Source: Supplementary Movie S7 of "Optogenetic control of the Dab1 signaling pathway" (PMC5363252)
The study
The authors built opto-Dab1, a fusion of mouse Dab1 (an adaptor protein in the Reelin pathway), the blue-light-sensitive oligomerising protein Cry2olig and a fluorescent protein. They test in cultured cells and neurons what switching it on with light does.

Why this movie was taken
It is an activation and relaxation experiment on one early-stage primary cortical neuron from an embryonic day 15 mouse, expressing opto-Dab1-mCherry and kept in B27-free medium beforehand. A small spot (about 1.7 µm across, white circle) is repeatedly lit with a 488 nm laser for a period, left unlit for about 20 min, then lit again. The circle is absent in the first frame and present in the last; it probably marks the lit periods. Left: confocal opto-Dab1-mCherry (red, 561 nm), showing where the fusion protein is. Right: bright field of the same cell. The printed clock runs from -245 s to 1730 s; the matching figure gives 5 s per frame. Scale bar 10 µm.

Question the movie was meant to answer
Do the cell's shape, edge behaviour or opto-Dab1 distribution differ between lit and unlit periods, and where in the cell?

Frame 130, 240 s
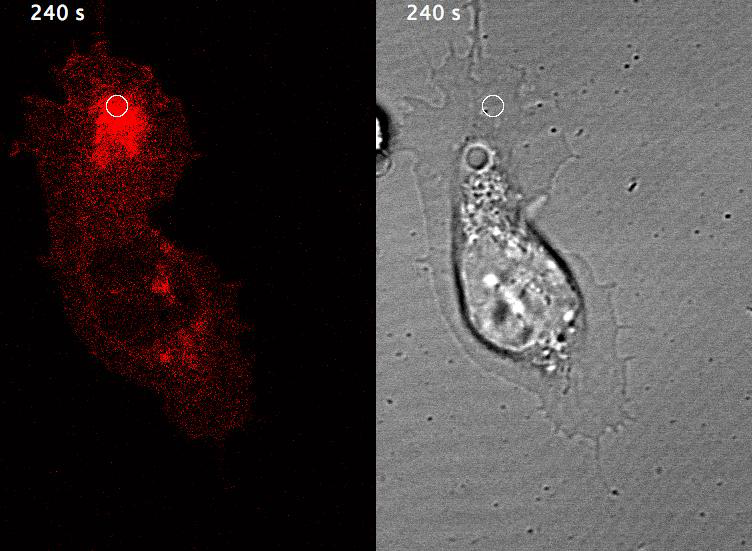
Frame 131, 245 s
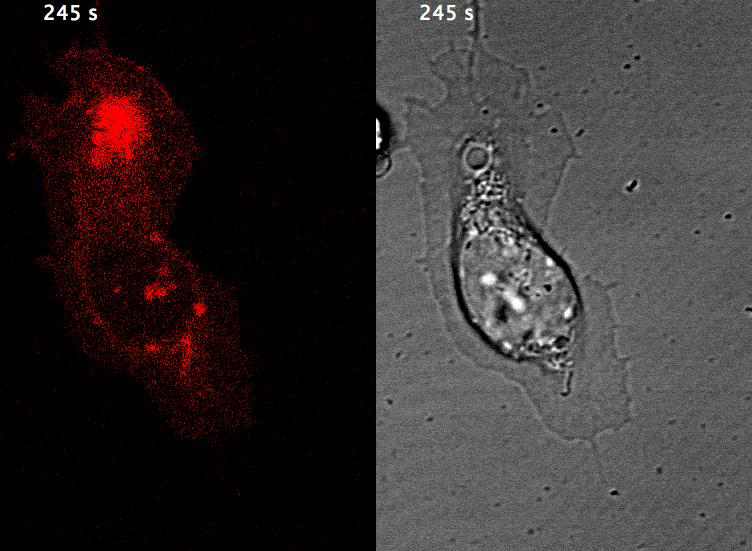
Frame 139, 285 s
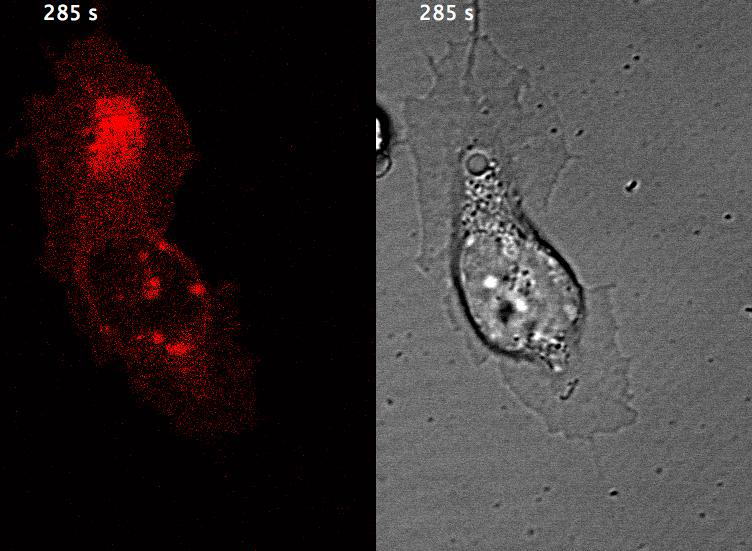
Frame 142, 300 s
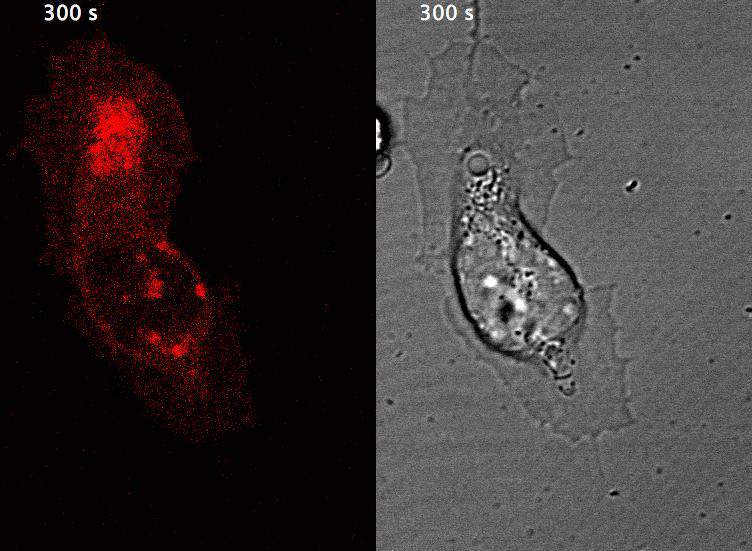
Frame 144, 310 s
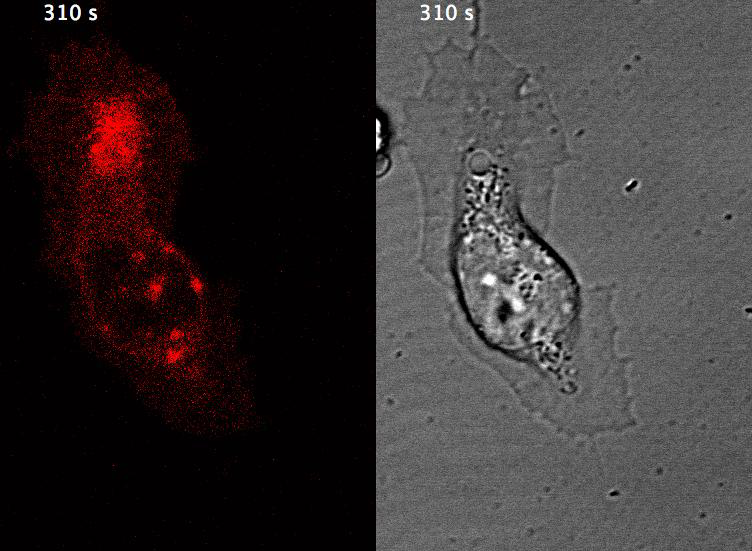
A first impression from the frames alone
As the opto-Dab1 patch decays, the edge goes from sustained advance to discrete pulses, then abruptly to quiet. In the kymograph the edge is broadly extended to about frame 164. It then makes three separate pulses near frames 175, 187 and 203, roughly 60-80 s apart by eye, each falling most or all of the way back. It stops near frame 210 and stays flat until relighting. Large pulses still occur when the patch is weak, so output does not scale with patch signal. Sustained, pulsatile and quiet states in sequence resemble an excitable or oscillatory actin network crossing thresholds as clustered Dab1 falls. The lit periods also show a peak then a dip (first: peak near frame 85, dip near 99; second: small peaks near 391 and 413). The threshold idea is inference from one cell and one line.

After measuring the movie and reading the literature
Cell edge pulses before quieting after light-off
In one young neuron, after one light-off, the edge stayed spread for nearly three minutes and then fell back through a few protrude-and-retract pulses, settling on its old outline about when the light-induced protein patch had gone; why it pulses is untested.

The limits come first. This is one neuron and one light-off. The tests that would establish a cause (repeats, graded light, reporters, inhibitors, unstimulated controls) cannot be run on these movies, and none of the five others opened gives a clean post-light stretch [13-16,36].

The pulses themselves are seen clearly. I outlined the cell in every frame. After light-off the upper lamella keeps spreading to a maximum near frame 162, 160 s later [6]. It then retracts in steps with re-advances: 10 pulses after frame 165, in all four front sectors, near frames 175-193 and 198-210 [39]. Of 78 radial lines, 69 re-advance in this window, against 7 before light and 13 in late dark [39]. Bright field shows the same lobes and activity [3,16], and most peaks survive changed cut-offs [16].

The first description needs correcting. The extended phase already undulates [12,35]. Intervals are about 60-120 s and too few to call periodic. The stop is staggered between sectors, and total area falls over some 50 frames [6,12]. The left flank simply collapses [39].

The link to the patch is ambiguous. Quiet arrives when patch enrichment is back at 1.02, against 0.99 before light [6], so no threshold is needed. Overall area falls with the patch, but that is a shared trend that disappears after high-pass filtering [39]. Pulse rise shows no correlation with enrichment (15 peaks, rho -0.06), with the left sector shrinking and the right growing [39]. That fits neither a simple proportional drive nor proves all-or-none pulses. Extension at equal enrichment is much larger in decay than in rise [35], so patch brightness is not the immediate drive.

The simplest account is delayed loss of a local licence for ordinary cycling. The unlit pole of the same cell pulses while the front is quiet [39], and growth-cone lamellipodia cycle at about 87 s [27]. Neuronal Akt-PH, Crk and Rap probes build over tens of seconds to minutes of light [43]. Against it, the authors think PIP3 is hydrolysed quickly after PI3K stops [42]. Antiphase with the opposite pole is present but also before light and in late dark [6], so it is not specific.

The source says ruffling ceased when illumination stopped [17], yet its Fig 6f shows edge spikes for minutes afterwards [24], undescribed. PA-Rac1 lamellipodia in PC-3 cells recede promptly [32]. Threshold-tuned excitable protrusions are known in other cells [28,38]. What remains is a new instance of familiar edge cycling, with an untested idea attached.

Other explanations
1. Excitable or oscillatory network crossing thresholds, about 22%. For: rise does not track enrichment [39]; threshold-dependent excitable protrusions known elsewhere [28,38]. Against: undulation in light, staggered stop, left-sector rises declining, no regular interval, quiet only at baseline enrichment. With 10 pulses after frame 165 in one cell, a null correlation does not show all-or-none behaviour.
2. Competition or membrane tension from the opposite pole as the main cause, about 12%. For: upper and lower area anticorrelated in early dark (-0.65 detrended [6]; -0.81 high-passed [23]); lower peaks 173 and 198 match upper troughs. Against: anticorrelation also exists before light (-0.41) and in late dark (-0.63) [6], so it is not specific to this phase; a whole-cell shift between halves could contribute; two matched events.
3. Stepwise retraction held by spikes or adhesions, about 5%. For: return to the same spiky outline [1,3]. Against: real re-advances of 2-8 um2 [39].
4. Artefact, about 1%. Bright field, columns and cut-offs agree [3,16,35]; the gain step is at frame 331, outside the window [1,4].

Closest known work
NEAREST opened: PMC4713067 [27], growth-cone lamellipodia cycling at mean 86.5 s (129.6 s with Rac1 inhibitor): same edge behaviour and time scale, no light-controlled decaying input. PMC4029798 [32], PA-Rac1 in PC-3: same light-on/off design; extension and ruffling 'promptly receded' at light-off, no pulse train reported. 
PMC5363252 (source, opened): same cell; pulses visible in Fig 6f, not described.
PMC6220176 (opened [28]): excitable Ras/PI3K protrusions, repeated under long EGF, single under short; other cells, no slow input decay.
PMC6413885 (opened [38]): threshold of excitable networks sets wave range and synchronous oscillation; Dictyostelium.
PMC3737352 (opened [25]): PI3K photoswitch in hippocampal neurons gives lamellipodia and wave-like structures; passages read give no post-light sequence.
PMC10724141 [26] and PMC8042924 [33] (opened): Rac-Rho crosstalk in protrusion cycles; PA-Rac1 ruffles argued to need a threshold.
PMC5394931: not in the open collection [34], known only through citations.
LEFT AS NEW: a described pulse sequence during decay of clustered Dab1, in one neuron.

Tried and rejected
My earlier statement that rise per pulse stays constant was narrowed: all 15 dark peaks give no correlation, but left falls and right rises [39]. Overall area-patch correlation (0.89) is a shared trend; it vanishes after high-pass (0.13) [39]. Single-line drift as the cause: rejected [12,35,39]. Lateral travelling wave: peak order suggestive, lags inconsistent (+3, -8, -11 frames) [23]; not claimed. S2 as a repeat: rejected for focus jumps [13,16]. Automatic measures in S1, S3, S5 failed [23]. Raw patch brightness replaced by a ratio because of the gain step at frame 331 [4,6]. Dips in the second lit period not analysed further.

